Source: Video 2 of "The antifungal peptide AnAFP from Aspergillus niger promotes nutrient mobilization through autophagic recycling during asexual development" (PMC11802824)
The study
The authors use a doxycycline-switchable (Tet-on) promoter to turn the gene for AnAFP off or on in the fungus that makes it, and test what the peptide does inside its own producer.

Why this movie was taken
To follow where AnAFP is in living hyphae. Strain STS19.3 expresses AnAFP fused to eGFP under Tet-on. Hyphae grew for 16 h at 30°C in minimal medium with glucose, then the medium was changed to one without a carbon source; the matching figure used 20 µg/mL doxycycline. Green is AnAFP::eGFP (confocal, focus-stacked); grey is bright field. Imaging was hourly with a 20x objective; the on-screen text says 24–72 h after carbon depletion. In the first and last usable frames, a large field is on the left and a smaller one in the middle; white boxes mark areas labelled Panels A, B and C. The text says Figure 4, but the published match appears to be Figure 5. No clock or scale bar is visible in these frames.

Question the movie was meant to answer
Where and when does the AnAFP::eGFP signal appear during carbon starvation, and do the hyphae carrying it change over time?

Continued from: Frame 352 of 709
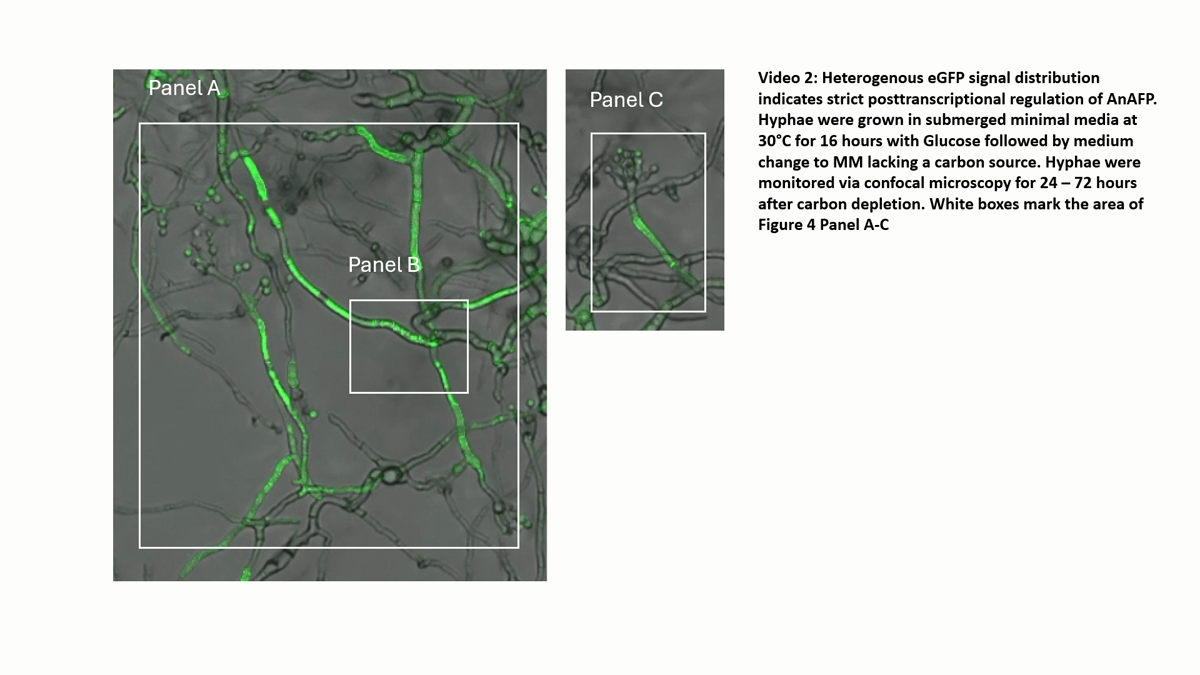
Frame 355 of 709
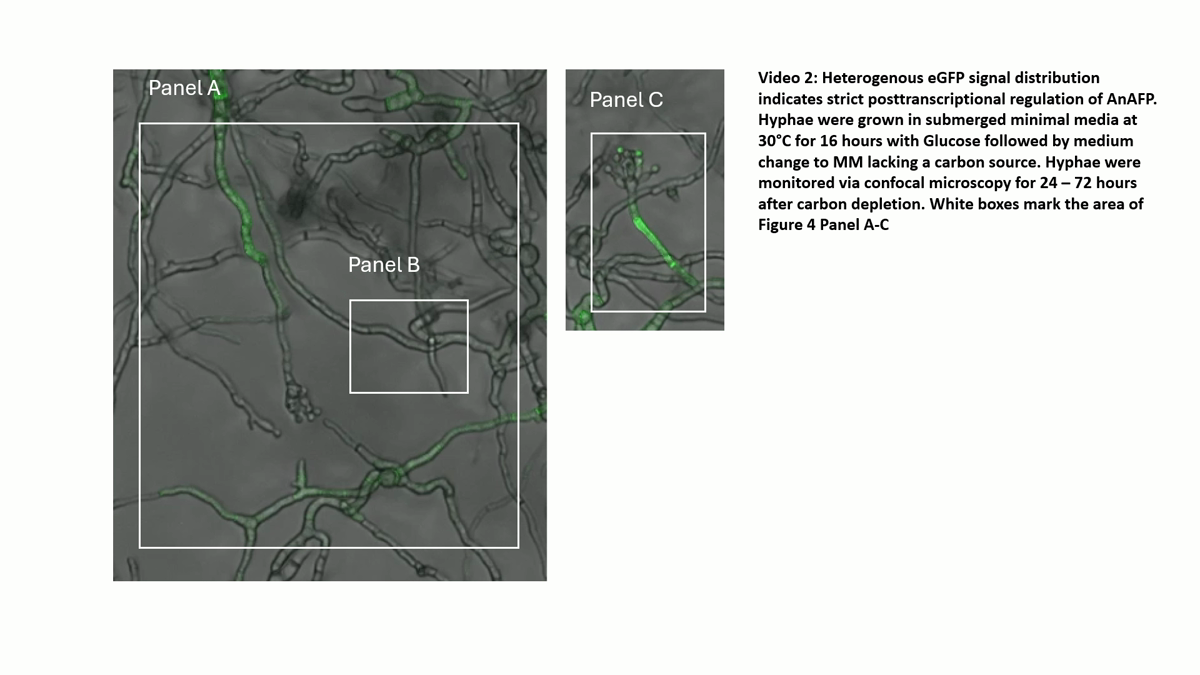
The mycelium has not shed its label and rebuilt itself; the recording of the large field has restarted, so last and first states again sit side by side. The short unlabelled stub is back below Panel B, as is the compact head in Panel A.

The comparison shows where AnAFP::eGFP accumulated and where it was lost over the recorded starvation. The swollen cell starts with moderate label and ends clear and nearly unlabelled with a sharp rim, probably emptied or filled by a vacuole, although one of its branches still carries label. Walls of emptied hyphae largely persist, fitting loss of contents rather than removal of the hypha, as reported for carbon-starved A. niger (PMC3527191). In the first strong carrier, the short late-labelled stretch is the neck just above the original head, where label was initially weak, so it is not simply a remnant of the bright upper stretch. Late local synthesis or redistribution could explain it. Panel C restarted two images earlier and shows only its early, labelled stalk on both sides of the jump.

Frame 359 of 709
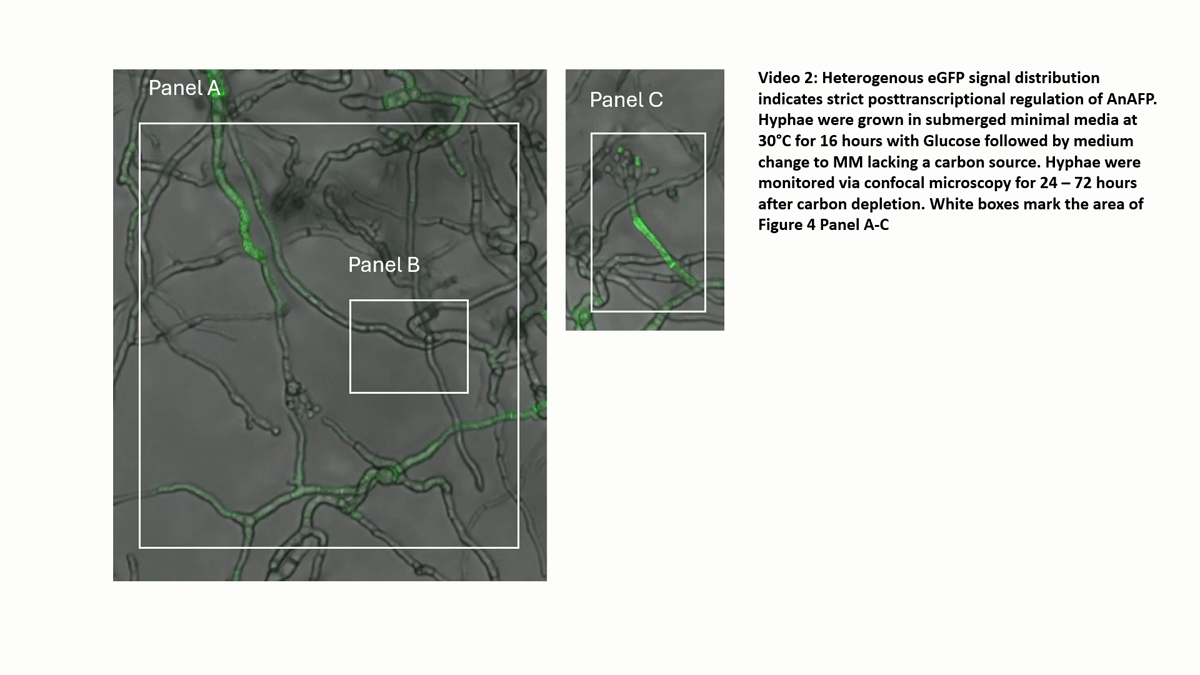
The starving mycelium is again spending recycled or stored material on tip growth in these replayed early images, and two thin hyphae far apart in the network lengthen together. Between the first and second images of the series, the stub below Panel B extends by roughly ten hyphal widths and crosses a labelled branch, while the reproductive hypha in Panel A reaches the base of the compact head. The head's cells begin to spread as it arrives, which supports displacement over shedding. Growth over this distance needs turgor and a steady flow of wall-building vesicles to the tip, so these hyphae are well supplied from behind although they carry little AnAFP::eGFP. The rate is uncertain because the time between images is not shown.

Non-extending hyphae gain label meanwhile. The long hypha entering Panel B brightens weakly, and the branch toward the field edge more clearly. Narrow bright bands sharpen beside the swollen cell and near the field edge, probably at septa. Local gathering or secretion there would fit, as secreted proteins do at septa in A. oryzae (PMC8303533), but neither is resolved here.

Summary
Starving *Aspergillus niger* probably recycles material from older compartments to support thin hyphae and reproductive structures, while septa allow neighbouring compartments to behave differently. One series of 28 images replays, so there are no independent repeats. The large field restarts near frames 131, 244 and 355; Panel C restarts two images earlier, near 123, 237 and 349, and must be shifted before the fields are compared. Twenty-eight hourly images would cover 27 h, not the stated 24–72 h, so order is given here by image number; if spread evenly, images are about 1.8 h apart.

In image 1, AnAFP::eGFP fills a few compartments, including the sinuous Panel A hypha and the Panel C stalk. Two thin hyphae then extend almost unlabelled and form reproductive heads; both fill at image 6, when Panel C also gains label (frames 36, 264). The sinuous hypha condenses at image 11. The Panel C stalk becomes a thread at images 13–14 and is almost dark at 15 (frames 79, 196, 312). The long hypha breaks into plugs at image 19, the reproductive hypha turns grainy at 20, and the Panel B compartment collapses at 28 (frames 130, 244). Necks beneath two heads and a side branch gain label late. Many emptied walls persist.

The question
The movie answers it partly. AnAFP::eGFP appears patchily and in turn, first in a few established hyphae and a reproductive stalk, then in late-growing hyphae and initially dim compartments (frames 1, 36, 264). Many carriers do change: diffuse label condenses, beads or disappears. In Panel B the labelled area shrinks by about 14% with almost unchanged total signal, which fits water loss and packing of cytoplasm rather than new synthesis. Some carriers stay full for most of the series, so label does not set the timing of failure. Without viability dyes, transcript reporters, free-eGFP or uninduced controls, the movie shows neither that AnAFP causes emptying nor that its control is post-transcriptional.

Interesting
After the Panel C stalk fails, it never refills; instead the neck between it and the head gains label and bulges, and the neck beneath the original Panel A head does the same at about the same time (frames 79–121). I am confident of the neck filling, not its cause: surviving compartments may make more fusion, or take up neighbours' cytoplasm. A membrane-integrity dye, a second cytoplasmic marker and photobleaching of the neck would distinguish these.

Label rises by about a third in both fields at one image, while some compartments do not change (frames 29 for Panel C, 36 for the large field). A shared cue or a longer imaging gap could explain it. The timing is clear, the mechanism is not. The original time stamps, then free eGFP and a promoter reporter in the same hyphae, would help.

Narrow bright bands cross labelled hyphae, including near the swollen cell (frames 36, 260, 359). They could be AnAFP gathering or being secreted at septa, as other proteins are in *A. oryzae* (PMC8303533); I am moderately confident they are septal. Co-image septal and secretory-vesicle markers, and use photobleaching to test whether label crosses the septa.

